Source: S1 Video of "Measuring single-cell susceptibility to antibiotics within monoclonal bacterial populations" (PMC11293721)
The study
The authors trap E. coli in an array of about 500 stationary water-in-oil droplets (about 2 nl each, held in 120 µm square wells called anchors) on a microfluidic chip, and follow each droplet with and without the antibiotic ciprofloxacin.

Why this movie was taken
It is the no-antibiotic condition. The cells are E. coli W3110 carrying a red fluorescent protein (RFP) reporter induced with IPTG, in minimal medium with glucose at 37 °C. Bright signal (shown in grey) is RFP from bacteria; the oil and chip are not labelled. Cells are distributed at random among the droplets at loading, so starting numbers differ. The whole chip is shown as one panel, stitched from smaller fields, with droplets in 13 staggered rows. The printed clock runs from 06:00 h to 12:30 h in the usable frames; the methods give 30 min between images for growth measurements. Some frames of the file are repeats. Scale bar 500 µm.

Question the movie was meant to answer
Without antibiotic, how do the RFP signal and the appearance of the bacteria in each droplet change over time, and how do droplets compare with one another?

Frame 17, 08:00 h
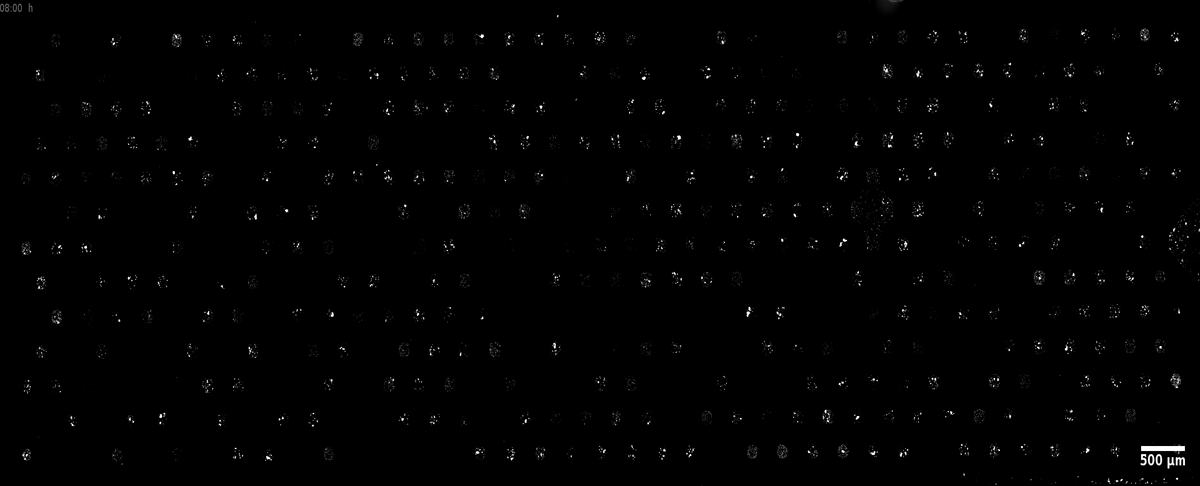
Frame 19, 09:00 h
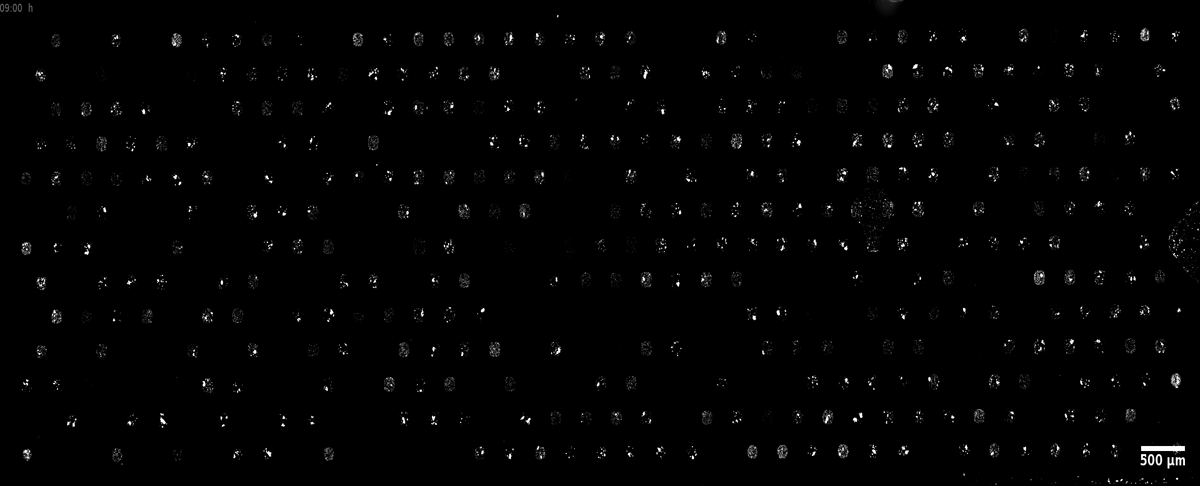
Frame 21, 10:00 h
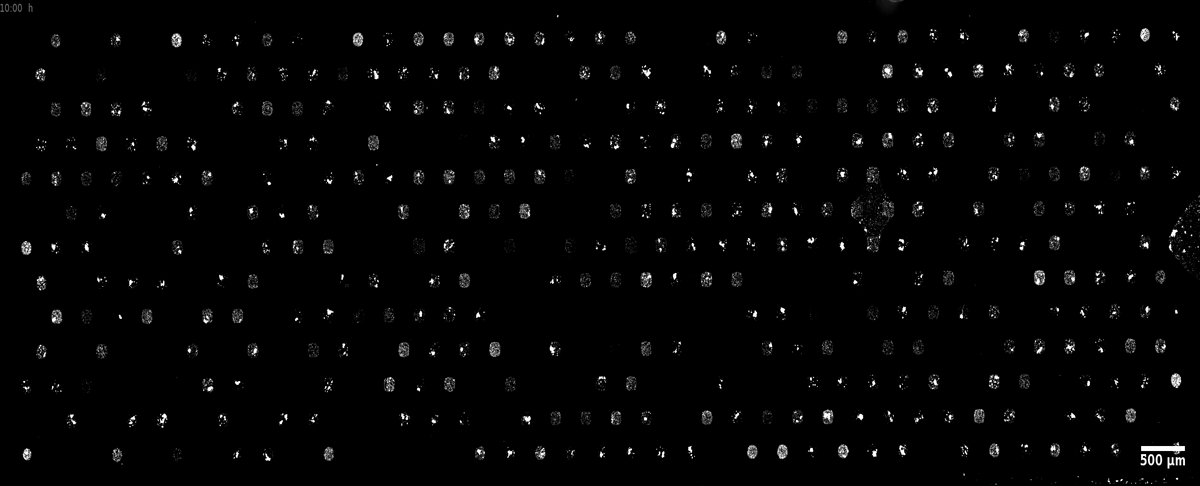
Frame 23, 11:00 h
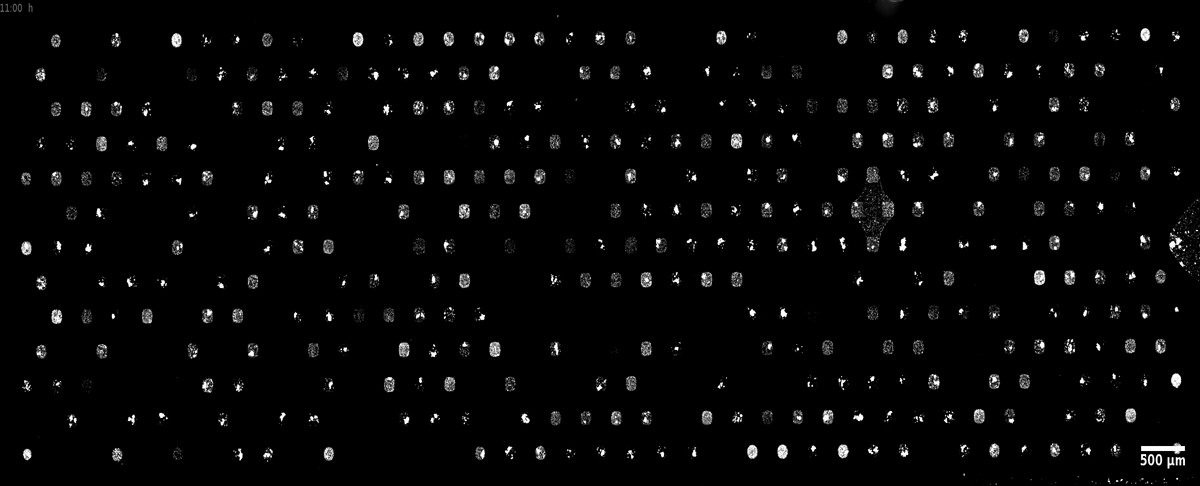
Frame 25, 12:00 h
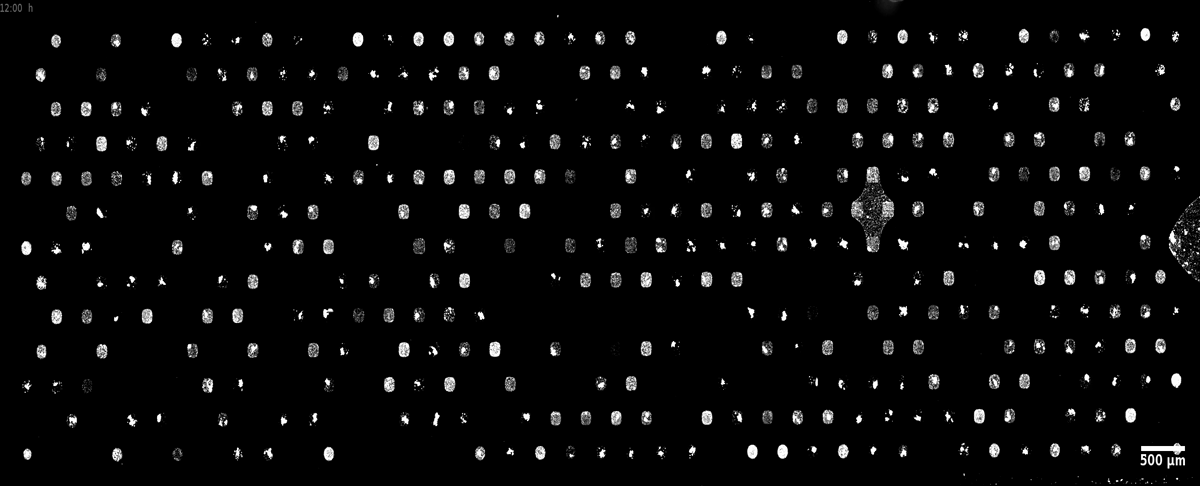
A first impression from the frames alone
Closely related bacteria either clump or stay dispersed in adjacent droplets, and the early form largely persists. Frames: from about 08:00 h some droplets gather RFP into one or a few masses while neighbours a few hundred micrometres away remain finely granular, and most keep their form for hours. Known from other work: W3110 at 37 °C can aggregate through antigen 43 (PMC5056481), which varies in phase heritably. Inference: sealing a few founders per droplet may turn single-cell phase states into visible droplet phenotypes, so the array could read out switching. Surfactant, droplet size or motility differences remain possible.

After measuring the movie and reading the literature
Bacteria clump in some droplets, not in others
On one chip without antibiotic, the same E. coli ended mainly clumped in 141 of 345 occupied droplets and more or less filled the other 204, with the form mostly settled by 9-10 hours; the source paper already shows the clumping, and its cause was not tested.

The tests that would establish the cause (adhesin deletion or reporter, recovery and reloading, founders counted at time zero) cannot be run on these movies, and the founder-number proxy gave a mixed answer. The cause is therefore untested.

The observation itself holds for this one chip. Of 480 wells, 345 became positive. By 12:30 h, 141 held RFP in compact masses with much of the droplet dark; 204 were filled or filling, and 3 lay close to the dividing line. Two components are preferred already at 08:00 and 10:00 h, before heavy saturation. Neighbours share a form no more than by chance (51.6% vs 51.5%), with no gradient or edge effect.

Persistence is partial. The form predicts the final class moderately at 08:00 h (AUC 0.80), well at 09:00 h (0.93) and nearly fully at 10:00 h (0.98). No filled droplet emptied into a clump after 10:00 h (0 of 46), but 51 of 190 low-coverage droplets filled in, 14 of them with a blob already visible. There are three forms: clumped, dispersed, and clump plus lawn. The 7 ng/ml whole-chip movie did not reproduce the two peaks, with filaments confounding.

Cell-cell adhesion is the simplest account of the clumps. For what makes droplets differ, independent sticky and non-sticky founders fit the class fractions with one number: predicted 41/30/29%, measured 41/29/30. But the first fraction is fitted and the split of the others moves with my threshold. At matched signal 4500, mixed droplets rise and clumped ones fall from 2 to 8 or more early peaks; at 3000 there is no such trend, the lowest bin contradicts the model, and area covered falls where the model expects a rise. Chance nucleation is as likely. Antigen 43 is a fair candidate for W3110, with inherited states in another strain, yet fimbriae or curli would look the same.

The source paper reports it: text, Fig. 5a with dispersed, mixed and clumped droplets, and Fig. 1e with both forms at 24 h on what appears to be this chip. The nearest later paper, same strain, says untreated droplets may be planktonic, clumped or both, and DH5alpha clumps in a fraction of 2 nl droplets. Left as new are descriptive numbers: fraction, timing and spatial independence.

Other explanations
(1) Chance nucleation: all cells equally sticky; a droplet clumps when one early aggregate forms and captures the rest. For: the final form is only weakly predictable at 06:00 h (AUC 0.62-0.70). Against: 103 of 345 droplets show no blob by the main threshold, though small aggregates could be missed at about 11 um per pixel. About 35%.
(2) Density or founder number alone. Against: clumped fraction across early-signal quartiles is 0.36, 0.38, 0.47, 0.43 at 06:00 h and 0.47, 0.40, 0.42, 0.35 at 04:00 h, no consistent trend. For: any blob rises weakly with early peaks at matched signal (rho 0.15, p 0.005). About 12%.
(3) Droplet size, surfactant or chip position. Against: no neighbour correlation, gradient or clear edge effect. Differences without spatial pattern remain possible. About 8%.
(4) Focus, stitching or display artefact. Against: both forms sit side by side in one field, and Fig. 5a and Fig. 1e show the same forms at higher magnification or at 24 h. Under 3%.
(5) Another adhesin than antigen 43: the authors suggest fimbrial adhesins; curli also possible. Not distinguishable here.
(6) Motility or chemotaxis differences: W3110 aggregation in bulk needs antigen 43 and motility. Untested; frames are 30 min apart.

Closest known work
Nearest: PMC13744871 (passages opened): same strain (W3110 lacYZ::mRFP-1) in stationary droplets. Untreated cells 'can yield both planktonic or clumps, or a combination of morphologies in different droplets'; no obvious relation of morphology to bacterial number. Same: the observation, including mixed droplets. Differs: labelled droplet images, with time-lapse named as a possible extension; no founder-state test in passages read. Left as new here: fraction on this chip, timing, spatial independence.
PMC7039976 (passages opened): DH5alpha in 2 nl droplets; clumping in a fraction of control droplets, one dominant clump in about 80% of clumping cases. Differs: strain, LB, beta-lactam study.
PMC12849860 (passages opened): extensive aggregation in untreated droplets; less with streptomycin or tetracycline.
PMC5056481 (passages opened): W3110 aggregation at 37 C depends on antigen 43 and motility; antigen 43 is phase variable. Bulk culture, tryptone broth.
PMC3764049 (passages opened): antigen 43 states are inherited; switching about 5e-3 (ON to OFF) and 5e-4 (OFF to ON) per cell per generation; isogenic aggregating and non-aggregating clones. Strain TG, no droplets.

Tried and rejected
Spatial clustering of clumped droplets: none. Early total signal as predictor: AUC 0.50-0.54 at 04:00-06:00 h. Direct founder counts from frames 1-3: most positive wells read near zero, so early peak counts were used; they follow 08:00 h signal (rho 0.76) but do not resolve one from two founders. Matched-signal founder test: mixed outcome, supportive at total 4500 for bins of 2 or more peaks, no trend at 3000, contrary in the lowest bin and in area covered. Apparent growth at 6-9 h: median 0.58 per h clumped, 0.60 mixed, 0.75 dispersed; not interpreted because saturation and overlap hide cells in clumps. Two-peaked Gini as proof of two cell states: rejected, since saturation and a mixed class contribute. S2 as a replicate: did not show two peaks, filaments confound. Not possible here: phase reporter, flu and fliC deletions, reloading, motility.

